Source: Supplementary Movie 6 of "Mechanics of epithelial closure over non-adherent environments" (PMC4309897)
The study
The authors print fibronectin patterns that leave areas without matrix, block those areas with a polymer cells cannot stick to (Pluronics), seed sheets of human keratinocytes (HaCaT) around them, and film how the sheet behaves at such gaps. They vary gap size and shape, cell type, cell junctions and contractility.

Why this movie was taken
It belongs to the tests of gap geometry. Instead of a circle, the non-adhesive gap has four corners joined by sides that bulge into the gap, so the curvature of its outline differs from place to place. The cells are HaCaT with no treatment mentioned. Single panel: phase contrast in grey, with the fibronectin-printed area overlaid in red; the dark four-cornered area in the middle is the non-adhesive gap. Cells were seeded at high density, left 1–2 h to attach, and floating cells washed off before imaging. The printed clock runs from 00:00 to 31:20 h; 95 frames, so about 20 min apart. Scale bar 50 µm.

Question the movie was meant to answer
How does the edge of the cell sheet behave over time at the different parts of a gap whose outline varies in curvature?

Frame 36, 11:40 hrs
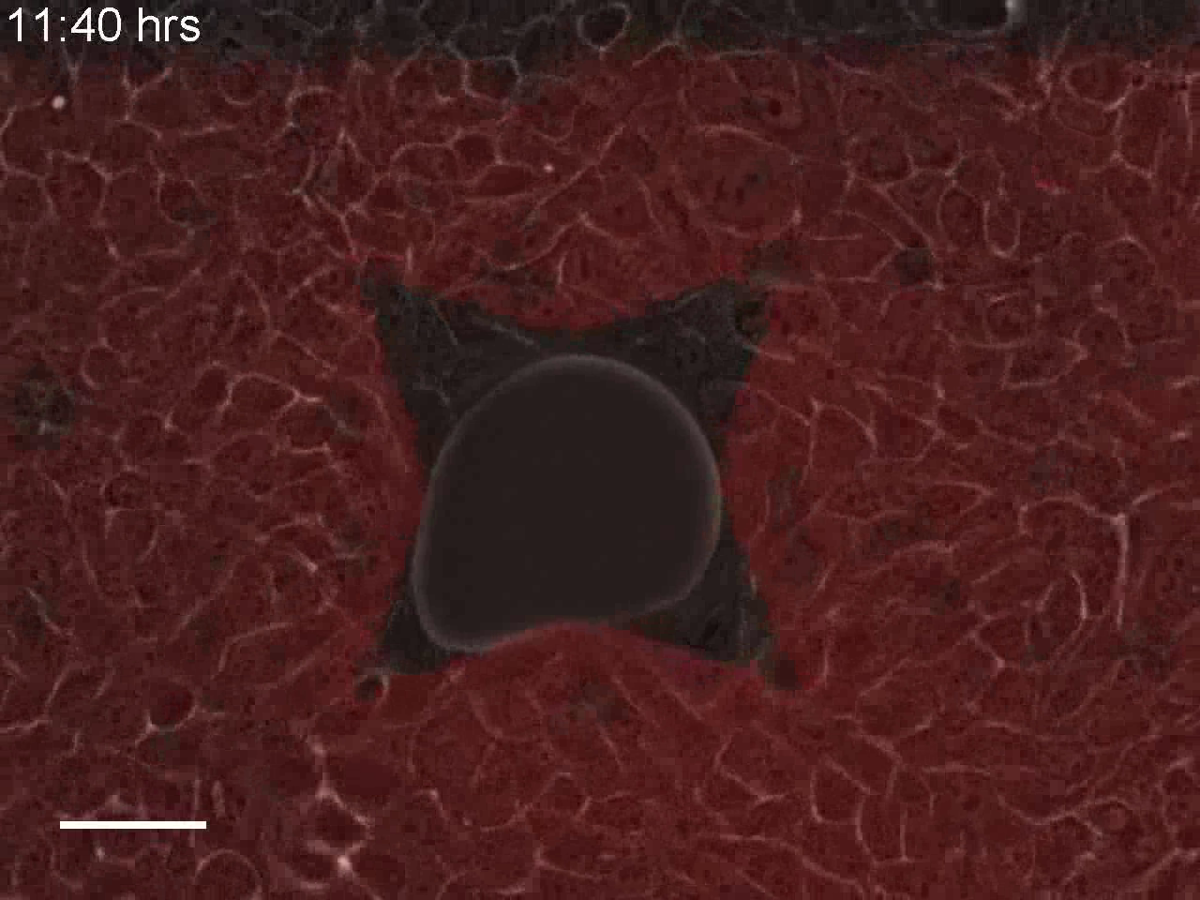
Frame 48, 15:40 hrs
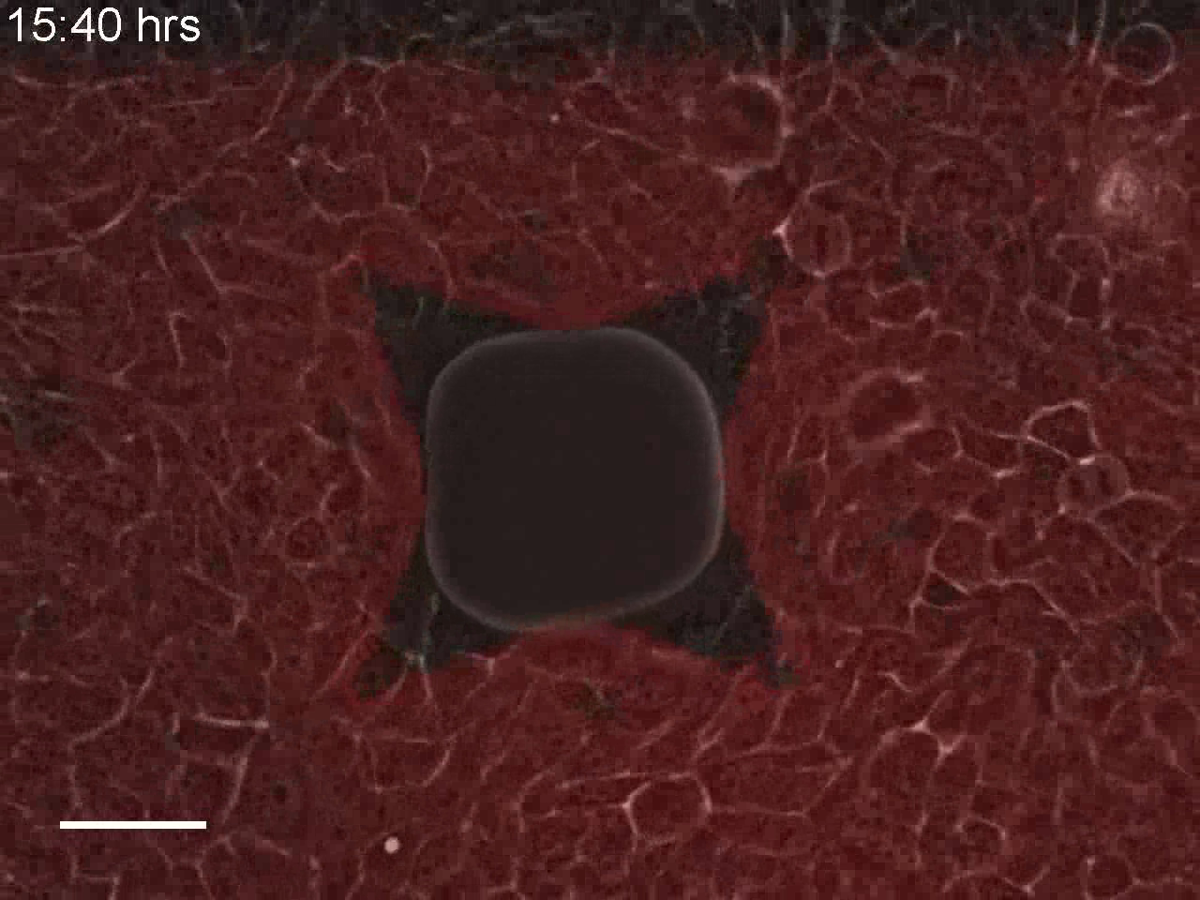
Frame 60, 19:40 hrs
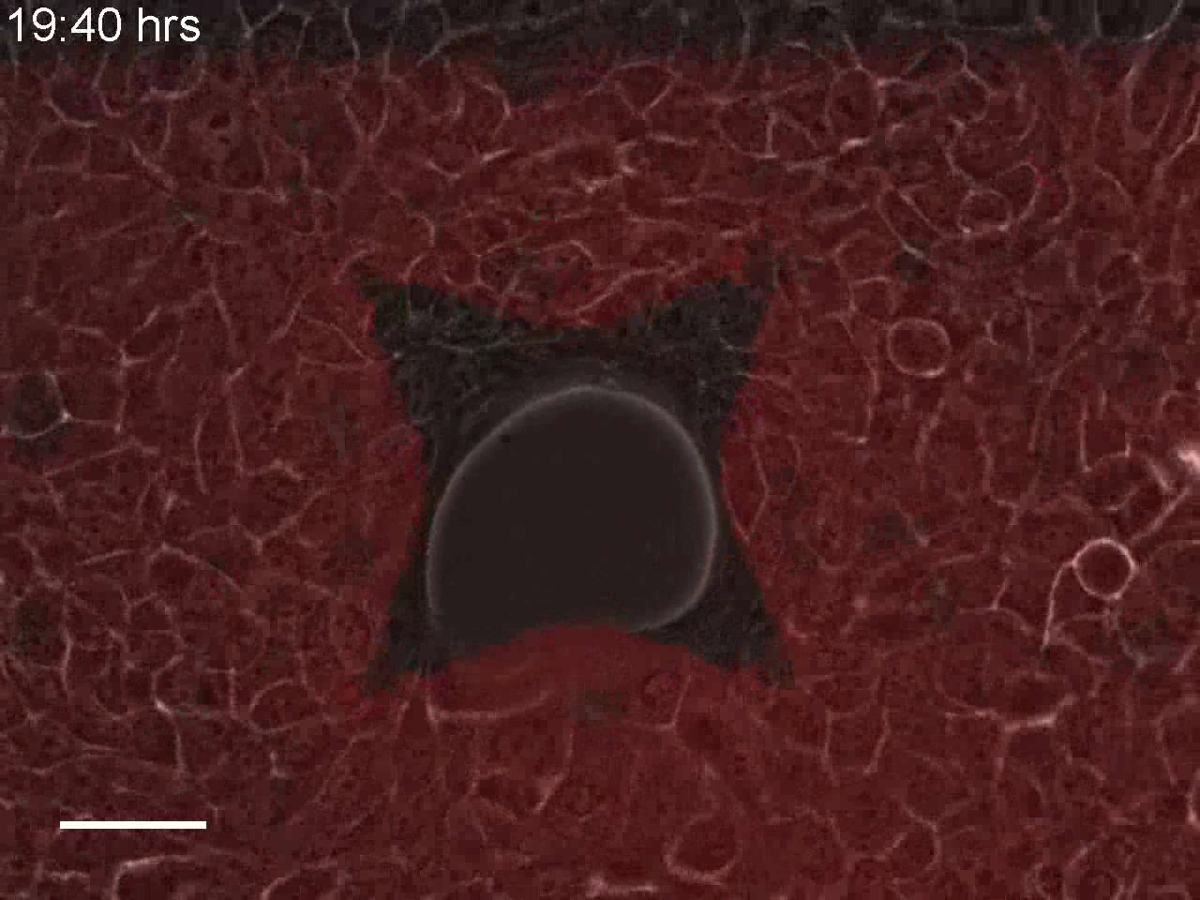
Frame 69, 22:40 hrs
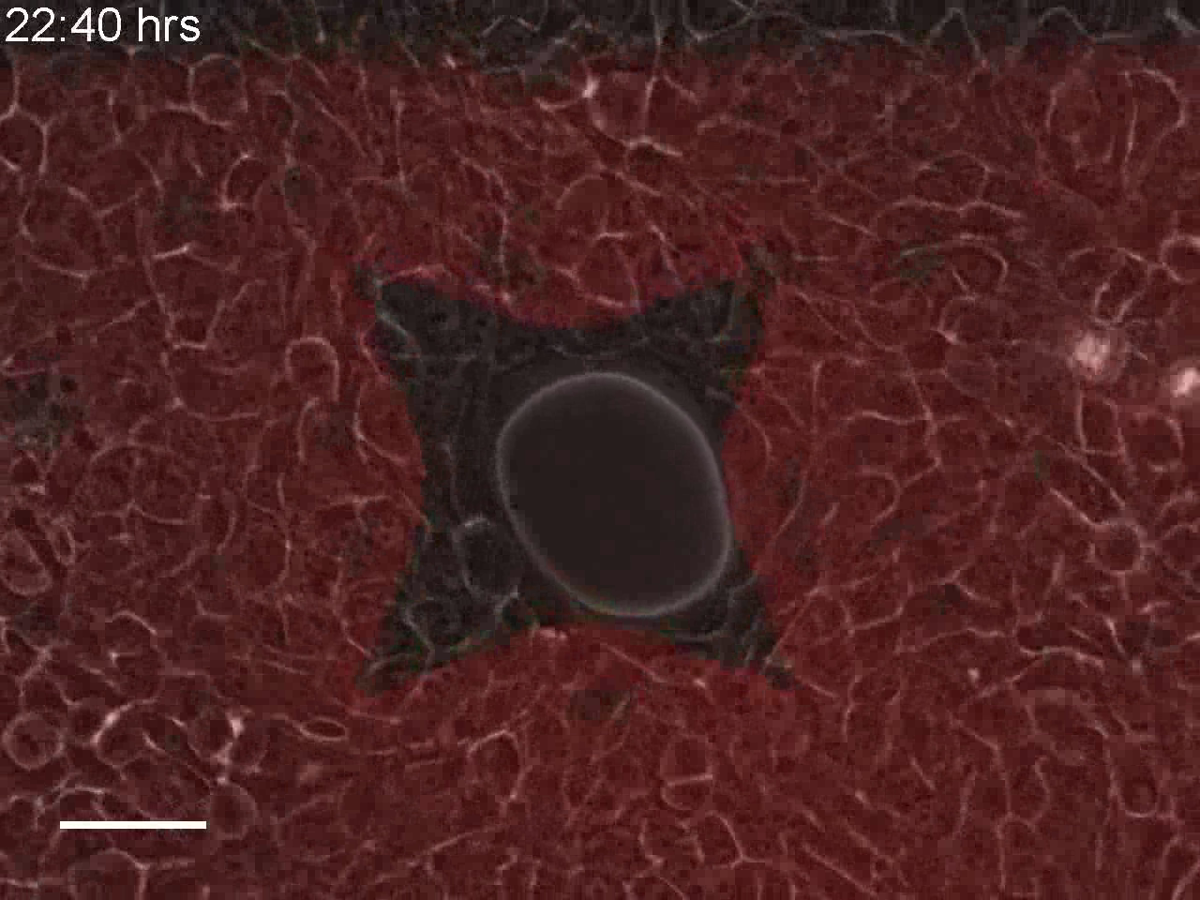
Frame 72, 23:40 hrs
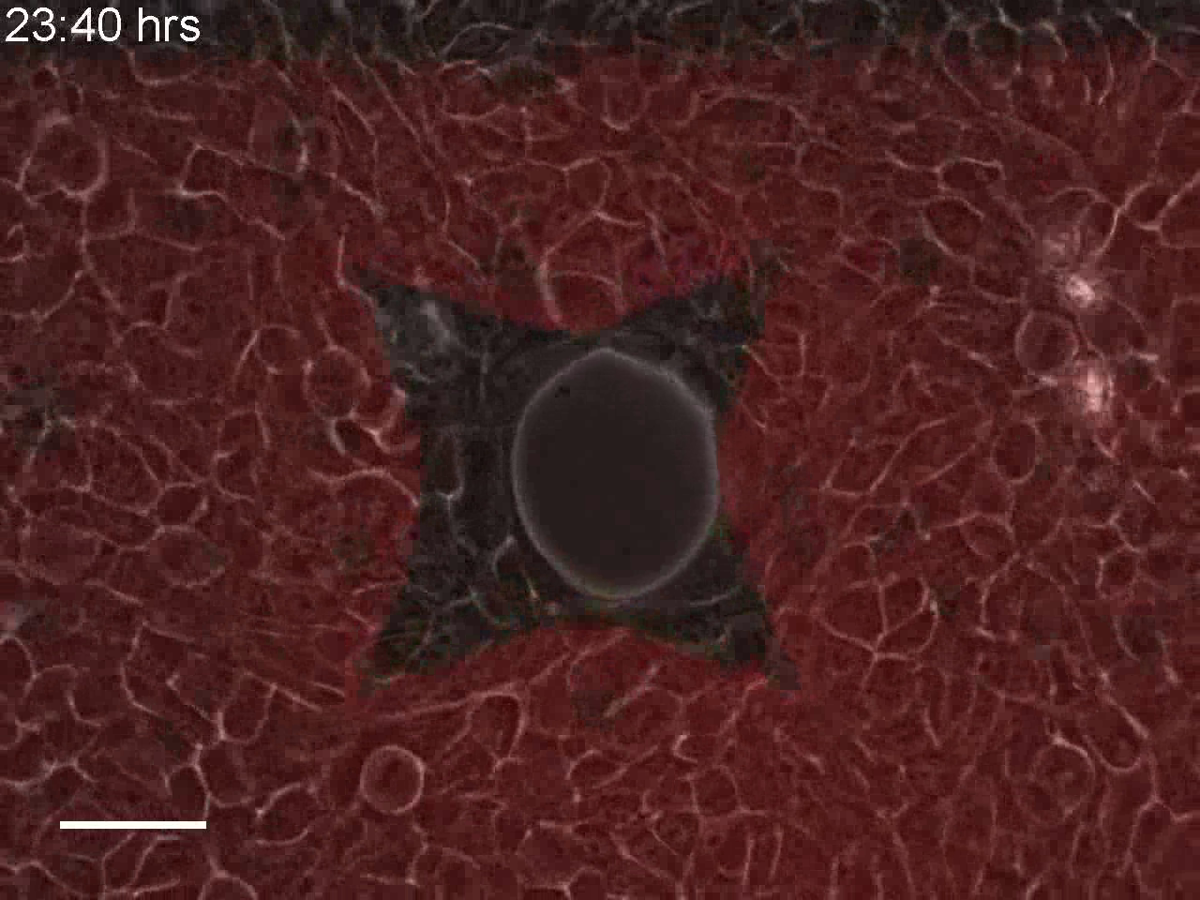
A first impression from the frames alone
The keratinocyte sheet swings back and forth over hours and appears to carry the suspended rim. Frames: tissue drifts up until about 16:40, down until about 21:00, up until about 24:00, then down again. Margins facing the flow's direction tend to gain while opposite margins lose. Established: slow collective velocity oscillations occur in confined epithelia. Inference: the gap may report a sheet-scale oscillation, with the free rim amplifying what the anchored sheet does. Only about two cycles are seen, so a persistent random swing is possible.

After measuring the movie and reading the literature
Skin-cell sheet sways for hours, moving its gap
In one of six films examined, a human skin-cell sheet around a star-shaped non-sticky hole began after about 14 hours to swing up and down by up to about 40 micrometres over about two cycles, and the upper and lower edges of the hole swung with it at about half that size.

What could not be tested comes first: there is one star-shaped gap movie, about two cycles, and 20-minute sampling. Whether the swing has a clock, and what causes it, stay open.

The movement itself is real. Before about 13 h, mean flow of the HaCaT sheet is modest, 2.5-5.5 um/h; during the swing it is about 10. The sheet then moves up, down, up and down, with vertical flow reversing at frames 48, 61, 73 and 84, about every 4 h. The four legs displace tissue 9.5, 43, 39 and 22 um. All four sides share the vertical motion, and it dies away by about 28 h.

Stage drift is excluded. Print corners stay within 4 px. As the overlay might be a pasted still, the stronger evidence is that velocities differ widely across each frame and the gap stays inside the print.

The rim follows vertically: top and bottom margins moved with the flow in 8 of 8 rim-legs, and the gap's vertical velocity tracks the sheet's at r = 0.84 with zero lag; before the swing there is no relation. One margin gains while the opposite loses, which a contracting and relaxing ring does not by itself produce. But the rim moves about half as far as the sheet, so amplification is wrong. Horizontally the rule held in only 5 of 8 rim-legs, and the left rim once moved 24.5 um against a weak mean flow. Zero lag does not say which drives which.

The autocorrelation trough of -0.75 at 4 h exceeds first-order noise, but in a window chosen by eye, and horizontal flow shows no oscillatory model fit. Left tissue turned before right in 4 of 4 reversals, and velocity turned mostly anticlockwise (64% of sites), though not on the mid-right side and with no shared handedness elsewhere.

It recurs in 0 of 5 other movies. Three untreated ones slow down, the thymidine movie has one coherent drift, and the knockdown is poorly tracked. I therefore rate a persistent random swing as somewhat more likely than a clock.

The passages read in the paper do not report it; perimeter fluctuations are ascribed to purse-string relaxation. Figure 3f skips it, and the supplement models radial closure. Coherent HaCaT sheet flow is known (PMC6131553), and I recall, but could not open, a paper on HaCaT sheet oscillation. What remains is a modest point about this movie: part of the edge's vertical advance and retreat is probably passive transport by the sheet. Measuring flow beside perimeter in the fluctuating 150 um gaps of Figure 3c would test it further.

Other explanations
1. Persistent random swing of collectively migrating cells, no clock: about 55%. Two cycles, 0 of 5 recurrences, vx without complex AR(2) roots; the thymidine movie shows coherent drift without a seen cycle [16, 22]. Against: AR(1) null rejected and half-cycles similar (4.2, 3.8, 3.6 h), in a window chosen by eye.
2. Rim contraction drives the sheet: about 5-10%. Opposite margins move the same way rather than both inward, and flow exceeds rim motion; zero lag does not exclude it.
3. Intermittent purse-string relaxation (the paper's account of perimeter fluctuation): does not by itself give translation of top and bottom together; may still act on area and on the left and right sides, where flow does not predict the rim. Area rate is unrelated to flow speed (r 0.26) or vy (0.06) [32].
4. A medium, temperature or serum pulse: about 5%, untestable here. PMC6131553 shows serum-evoked HaCaT sheet motion after starvation.
5. Stage drift or registration: about 2% [2, 3, 22].

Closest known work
Nearest opened: PMC6131553 (passages). Same: HaCaT sheets, long-range coordinated flow measured by PIV. Differs: serum after starvation triggers it, direction is persistent, no gap edge; no reversing swing in the passages read. Left as new: the reversing swing and the gap edge following it vertically, in one movie.
Others: PMC7075903 (opened by passages, 33), active-matter theory that mentions oscillations and cites confinement work (Deforet 2014, Notbohm 2016); no gap. PMC10499792 (opened by passages, 34), synchronised actin oscillators and collective rotation in confined endothelial cells; different cells and readout. PMC5990758 (abstract only, 24), velocity waves behind an advancing front. PMC9371707 (abstract only, 17), keratinocyte global sheet displacements on leaving quiescence.
From memory, a lead not a test: Peyret et al. 2019, Biophys J, 'Sustained oscillations of epithelial cell sheets', which I recall used HaCaT. Not found (23, 27; a guessed id failed, 38). If recalled correctly, the sheet oscillation is already known and only the gap-edge coupling would be additional.

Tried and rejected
- Stage drift: rejected [2, 3, 22].
- Amplification by the rim: rejected, slope about 0.5 or less [21].
- Flow leading the rim: not shown; best lags top -1, bottom +1, centroid 0 frames [21].
- Following on all sides: rejected; 8 of 8 vertical but 5 of 8 horizontal rim-legs [21].
- Flow speed driving area loss: no useful correlation. Area falls from about 7,530 to 4,190 um2 between frames 47 and 55, then rebounds to about 5,430; one event [32].
- A shared handedness: rejected; medians in other movies -0.23, 0.02, 0.20, and 0.18 in this movie before the swing [26].
- First PIV run on other movies gave no output [15]; rerun serially on half-size frames [16], so speeds below about 2 px per frame are coarse there.
- Small print marks were poor references (apparent jumps up to 19 px under moving cells); corners were used instead [22].

